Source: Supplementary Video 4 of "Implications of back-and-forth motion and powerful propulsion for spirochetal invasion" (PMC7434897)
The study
The authors examine how single Leptospira cells, thin spiral bacteria driven by two periplasmic flagella (one per cell end), behave at a liquid-gel border, and measure swimming force by holding a bead attached to a cell with optical tweezers.

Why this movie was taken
It belongs to the bead-labelling part of the force measurement. Cells of the saprophytic species L. kobayashii, in potassium phosphate motility medium, were mixed with 1.0 µm carboxyl latex beads, which attach to the cell surface spontaneously, without antibody or other linker. The view is a single grayscale panel, with no fluorescent marker; the method described is dark-field microscopy, in which beads and the much thinner cell body (about 0.14 µm in diameter) appear bright on dark. No clock or scale bar is printed; the 1 µm beads give a rough scale. Force recordings were made at 500 frames per second, but the rate of this movie is not stated, nor whether the laser trap was on.

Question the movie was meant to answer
How does a bead attached to the cell surface behave relative to the cell body over time?

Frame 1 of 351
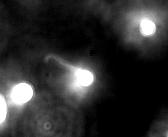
A single *Leptospira kobayashii* cell is carrying a 1 µm latex bead, and the visible part of its body runs from the bead to a free end bent into a hook. Inside a leptospire, two short periplasmic flagella, one anchored near each pole, lie between the outer membrane and the helical protoplasmic cylinder. Known work shows that their rotation bends the ends into a gyrating spiral or hook and rolls the cell body the opposite way. In swimming cells the leading end is typically spiral and the trailing end hooked; asymmetric ends drive travel, whereas matching ends tend to leave the cell rotating in place.

The bead binds the outer surface without a linker, probably through adsorption to outer-membrane proteins or lipopolysaccharide. The movie therefore tests whether that attachment point stays fixed, or moves along the body as mobile surface molecules are carried over a fluid outer membrane.

For now, the bead sits at or near one end of the visible body. Its glare could hide a further stretch of cell, so I can't say that it marks the pole. The hook suggests flagellar bending at the free end, but one frame shows neither rotation nor swimming direction. The neighbouring beads have no visible cell attached and can serve as references for Brownian motion or drift.

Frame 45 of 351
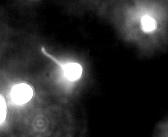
The cell is bending its free end and moving with its bead, probably because the flagellum at that pole is turning and the body is rolling. The hook changes side again and again: it points one way, blurs or shortens to a bright tip as it swings through the line of sight, then points the other way. In the last quarter of the interval it stays curled to one side. A curved end carried around the body axis would project this way, although a flip can take as little as one frame, so direction and rate can't be read.

Over the first two thirds, bead and hooked tip advance together toward that end by about 0.8 bead diameters, several times the net shift of the neighbouring beads. That suggests propulsion with the hook leading, though a laser trap could also pull.

The tip then turns back toward the bead while the bead hardly moves along the cell. From about frame 30 the arm, measured along its curl, loses roughly 0.6 of a bead diameter. The bead may be starting to slide along the outer membrane toward the tip. A cell tilting out of focus would look similar, and no arm has yet appeared on the other side to balance the loss, so sliding is not established.

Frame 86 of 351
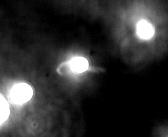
The bead is sliding along the cell toward the hooked end, so it no longer sits at the end of the visible body. An arm appears on the side away from the hook about 15 frames into the interval and grows to roughly 0.8 of a bead diameter, while the hooked arm, followed along its curl, loses about one bead diameter. The cell's overall length stays nearly the same. Tilt or refocusing would not normally make one arm give up what the other gains, so a mobile attachment in the fluid outer membrane is the better explanation. The new arm is faint at first, so some of its growth may still be refocusing.

The hooked tip draws in while the bead stays almost still for the first two thirds; the cell body therefore seems to move under the bead, away from the hook, and the bead then follows. It ends about half a diameter away, partly sideways, which is no farther than the free neighbour drifts. The earlier run toward the hooked end has stopped.

The hook stays curled to one side for most of the interval, with brief foreshortening to a bright tip, then switches sides three times in the last dozen frames. A bent end carried around the body axis by flagellar rotation and rolling would do this, though the sense of rotation can't be read.

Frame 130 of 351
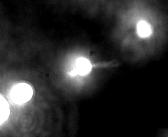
The cell keeps turning both ends and makes only a little headway toward its far, unhooked end. That tip advances about 0.8 of a bead diameter, while the bead and the hooked tip advance about 0.3. The bead also jumps from side to side about twice as much as a free neighbour, as expected if it is carried around a rolling body. The hooked end changes side many times, shows as a compact bright spot, probably where it points along the optical axis, and at times lies almost straight. The far arm bows, straightens and blurs into a wider band, so it too is probably gyrating, driven by its own flagellum. Two ends whose thrusts nearly cancel would give much rotation and little travel, although bead drag or a trap could also hold the cell back.

The far arm ends clearly longer, by about half a bead diameter, and the hooked side slightly shorter. The bead is probably still creeping toward the hooked end on mobile outer-membrane molecules. The two changes do not balance this time, so part of the far arm's gain is likely tilt or refocusing.

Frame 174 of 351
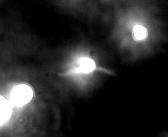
The bead's attachment point now appears to move back along the cell, away from the hooked end it had seemed to approach. The hooked arm re-emerges and lengthens over the first half of the interval, then holds, while the far arm ends shorter. From shortly after the start, the cell's tip-to-tip span changes little compared with this exchange, so tilt alone explains it less well than sliding, although bead glare and curling still limit the measurement. The bead ends slightly toward the far end while the hooked tip extends the opposite way, as expected if surface molecules are mobile in a fluid outer membrane. Any sliding is therefore probably back and forth, rather than steadily toward the hook as earlier notes suggested.

The bead also switches from one side of the body axis to the other, probably carried around as the cell rolls. Both arms keep reversing their curvature, consistent with flagella still turning at both ends, yet the cell makes little net progress.

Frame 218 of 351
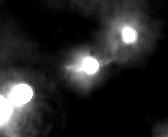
The cell keeps turning its ends without travelling far, and the bead's attachment point shows no net slide along the body over this interval. The arm pointing toward the lone free bead reverses its bend, blurs, shows a shallow S-shaped wave, then straightens. A curved or spiral end gyrating under flagellar torque would project this way, though its direction or rate can't be read.

That arm grows by nearly half a bead diameter in the first two thirds while the opposite, hooked arm shortens by about a quarter. Both changes then undo themselves, and the far arm fades against the free bead's glare. A small slide toward the hook and back could do this, but the arms change unequally, so tilt into and out of focus probably adds to it. The earlier exchanges were larger and better balanced.

The arms leave the bead at changing levels, and the bead keeps jumping across the body axis, so the body is probably still rolling. The cell's bead ends about 0.2 of its diameter nearer the far end, less than the free bead drifts, so there is no clear sign of net propulsion; balanced end thrusts, bead drag or a trap could explain that.

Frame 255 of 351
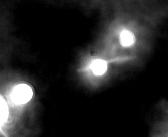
The cell creeps toward its longer, unhooked end while turning both ends, and its bead lags slightly behind. Early on, the arm pointing toward the lone free bead lengthens by about 0.4 of a bead diameter while the hooked arm shortens by about 0.2, and the bead moves only about a quarter of a diameter. That fits the attachment point sliding toward the hooked end, perhaps because the adhesin is mobile in the fluid outer membrane. The longer arm was faint beforehand, so refocusing probably accounts for the excess. No comparable one-way exchange follows.

The hooked arm changes side every few frames, curling sharply, straightening and shortening, as a bent end gyrating under flagellar torque would. The longer arm bends less.

The bead ends about half its diameter nearer the longer arm's end, while the free bead moves less and not in that direction. The labelled bead has been drifting this same way since about frame 100, by about 1.4 diameters in all. So slow propulsion with the longer arm leading is plausible, but Brownian drift of cell and bead could still produce it, and a trap could bias it.

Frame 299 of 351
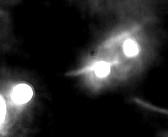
The cell body slides past its nearly stationary bead, hooked end first. In the second half of the interval, the hooked arm extends by nearly a bead diameter while the opposite arm retracts by roughly half to three quarters. Both tips move the same way and the overall span changes little, so tilt or curling explains this poorly. The direction is opposite to the slide between frames 30 and 95, so the attachment point can shift both ways along the cell. It also marks a turn in the cell's own movement: the slow creep toward the unhooked end stops and the body now heads the other way, leaving the bead behind.

Probably the bead's adhesin travels in the fluid outer membrane while flagella drive the cell cylinder beneath it; drag or a trap could hold the bead back. In other work, beads coated with antibody against the cell surface or its lipopolysaccharide also moved along leptospires, and flagella-driven rolling under such mobile anchors is thought to power crawling (PMC7225975). Both arms still change curvature, consistent with turning ends.

A second leptospire's flexing end moves in nearby. The lone bead drifts farther than the cell's bead, and a blurred strand, perhaps another cell, appears beside it, so it is only a rough reference for Brownian motion.

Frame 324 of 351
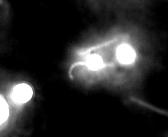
The cell is turning its hooked end vigorously while its bead catches up with it, moving about 0.4 of a bead diameter toward the hook. The hooked arm starts almost straight, takes a shallow S-shape, then curls to one side and the other many times, sometimes holding a side for several frames and sometimes switching from one frame to the next, as a bent end carried around the body axis by flagellar torque would. The bead also crosses the body axis and returns, so the body is probably rolling.

The hooked tip no longer advances, because the arm is now strongly curled and slightly shorter along its curl. The opposite tip follows the bead, and that arm's length hardly changes. The previous slide has therefore stopped, and the bead may be slipping weakly back toward the hook. Weak propulsion, hook first, is possible, but the neighbouring bead drifts partly the same way.

The blurred strand beside that bead sharpens into a thin, straight filament, very probably another leptospire. Its front advances more than a bead diameter past the labelled bead while its far end draws in behind the neighbouring bead, so it is moving lengthwise as well as coming into focus. Contact with it could disturb either bead.

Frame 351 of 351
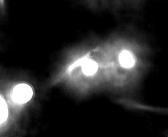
A third leptospire swims lengthwise past the labelled cell. Its front end advances almost two bead diameters beyond the labelled bead while its rear leaves the neighbouring bead's side, bends into a hook that swings from side to side, then follows. A hooked trailing end fits forward swimming driven by asymmetric ends. The neighbouring bead is not carried along, so it is probably not attached.

The bead-carrying cell still makes little progress. Its hook keeps swinging, showing as a short arm with a bright tip, probably foreshortened as the end gyrates, and then as a curl again. The opposite arm lengthens by about half a bead diameter, the hooked arm looks shorter, and the bead ends about a third of a diameter nearer the hooked end. The bead is probably sliding that way again, but foreshortening and the crossing cell blur the hooked arm's length.

Overall, the bead stays bound yet shifts back and forth along the cell, as a mobile outer-membrane anchor would allow. The long slide toward the hook between about frames 30 and 95, and the reverse slide just before frame 299, are the best evidence.

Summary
Two periplasmic flagella, one anchored at each pole, drive a leptospire from inside by bending its ends and counter-rolling the helical body. The bead binds the outside, probably to proteins or lipopolysaccharide in the fluid outer membrane, so its anchor can shift while the cell turns beneath.

At frame 1 the hooked arm is long and no arm shows beyond the bead. Between about frames 30 and 95 the hooked arm shortens by about 1.5 bead diameters while a new arm grows on the other side, so the bead slides toward the hook. It slips part of the way back around frames 136–160, creeps toward the hook again, then slides nearly a bead diameter away from it just before frame 299. The hooked end repeatedly changes side, curls and straightens, while the other arm bends less, as gyrating ends would. The bead often jumps across the body axis, probably carried by rolling.

The bead first moves hook-first, then creeps about 1.8 bead diameters the other way between frames 45 and 291, then turns back, finishing less than one diameter from its start. By frame 351 another leptospire has swum past lengthwise.

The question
The bead stays bound throughout but does not stay at one place on the cell: it very probably slides back and forth along the body. From frame 30 to 290 the two arms' lengths, followed along their curls, change in opposite directions, while the total stays nearly constant. Tilt, curling or refocusing would not normally do that. The largest slide, frames 30–95, runs toward the hooked end, and the one just before frame 299 runs away from it past a nearly stationary bead. Glare and faint focus still limit the smaller exchanges, and the crossing cell confuses the end. Without a stated frame rate, true speed cannot be given, and no link to rotation is shown.

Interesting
1. The sliding reverses direction, and at its largest slides the cell body moves first while the bead lags. The bead may simply be dragged by the liquid while its anchor flows in the membrane, or be driven by rolling that reverses with the flagella. I am confident of the reversal, unsure of the cause. Tracking bead and both tips in three dimensions at high speed, in wild-type and non-motile mutant cells, would separate these.

2. The cell turns both ends but creeps back and forth instead of swimming off. In the paper's Video 7, an untrapped cell carries a bead at its trailing end for about ten bead diameters, so bead load alone need not stop a cell. In Video 5 a trapped bead stays within about half its diameter, whereas this one wanders about two, so a firm trap seems unlikely. Matched end shapes, or a bead partway along the body, could explain it. I am only moderately confident, as trap strength is unknown. Classifying end shapes against bead position, trap off, would test it.

3. The crossing leptospire passes near both beads without visibly carrying either away. Bead capture may need longer contact or particular surface patches, or the cell may lie at another depth. This is one event, so my confidence is low. Counting contacts and captures with depth-resolved imaging, and varying bead chemistry, would test it.

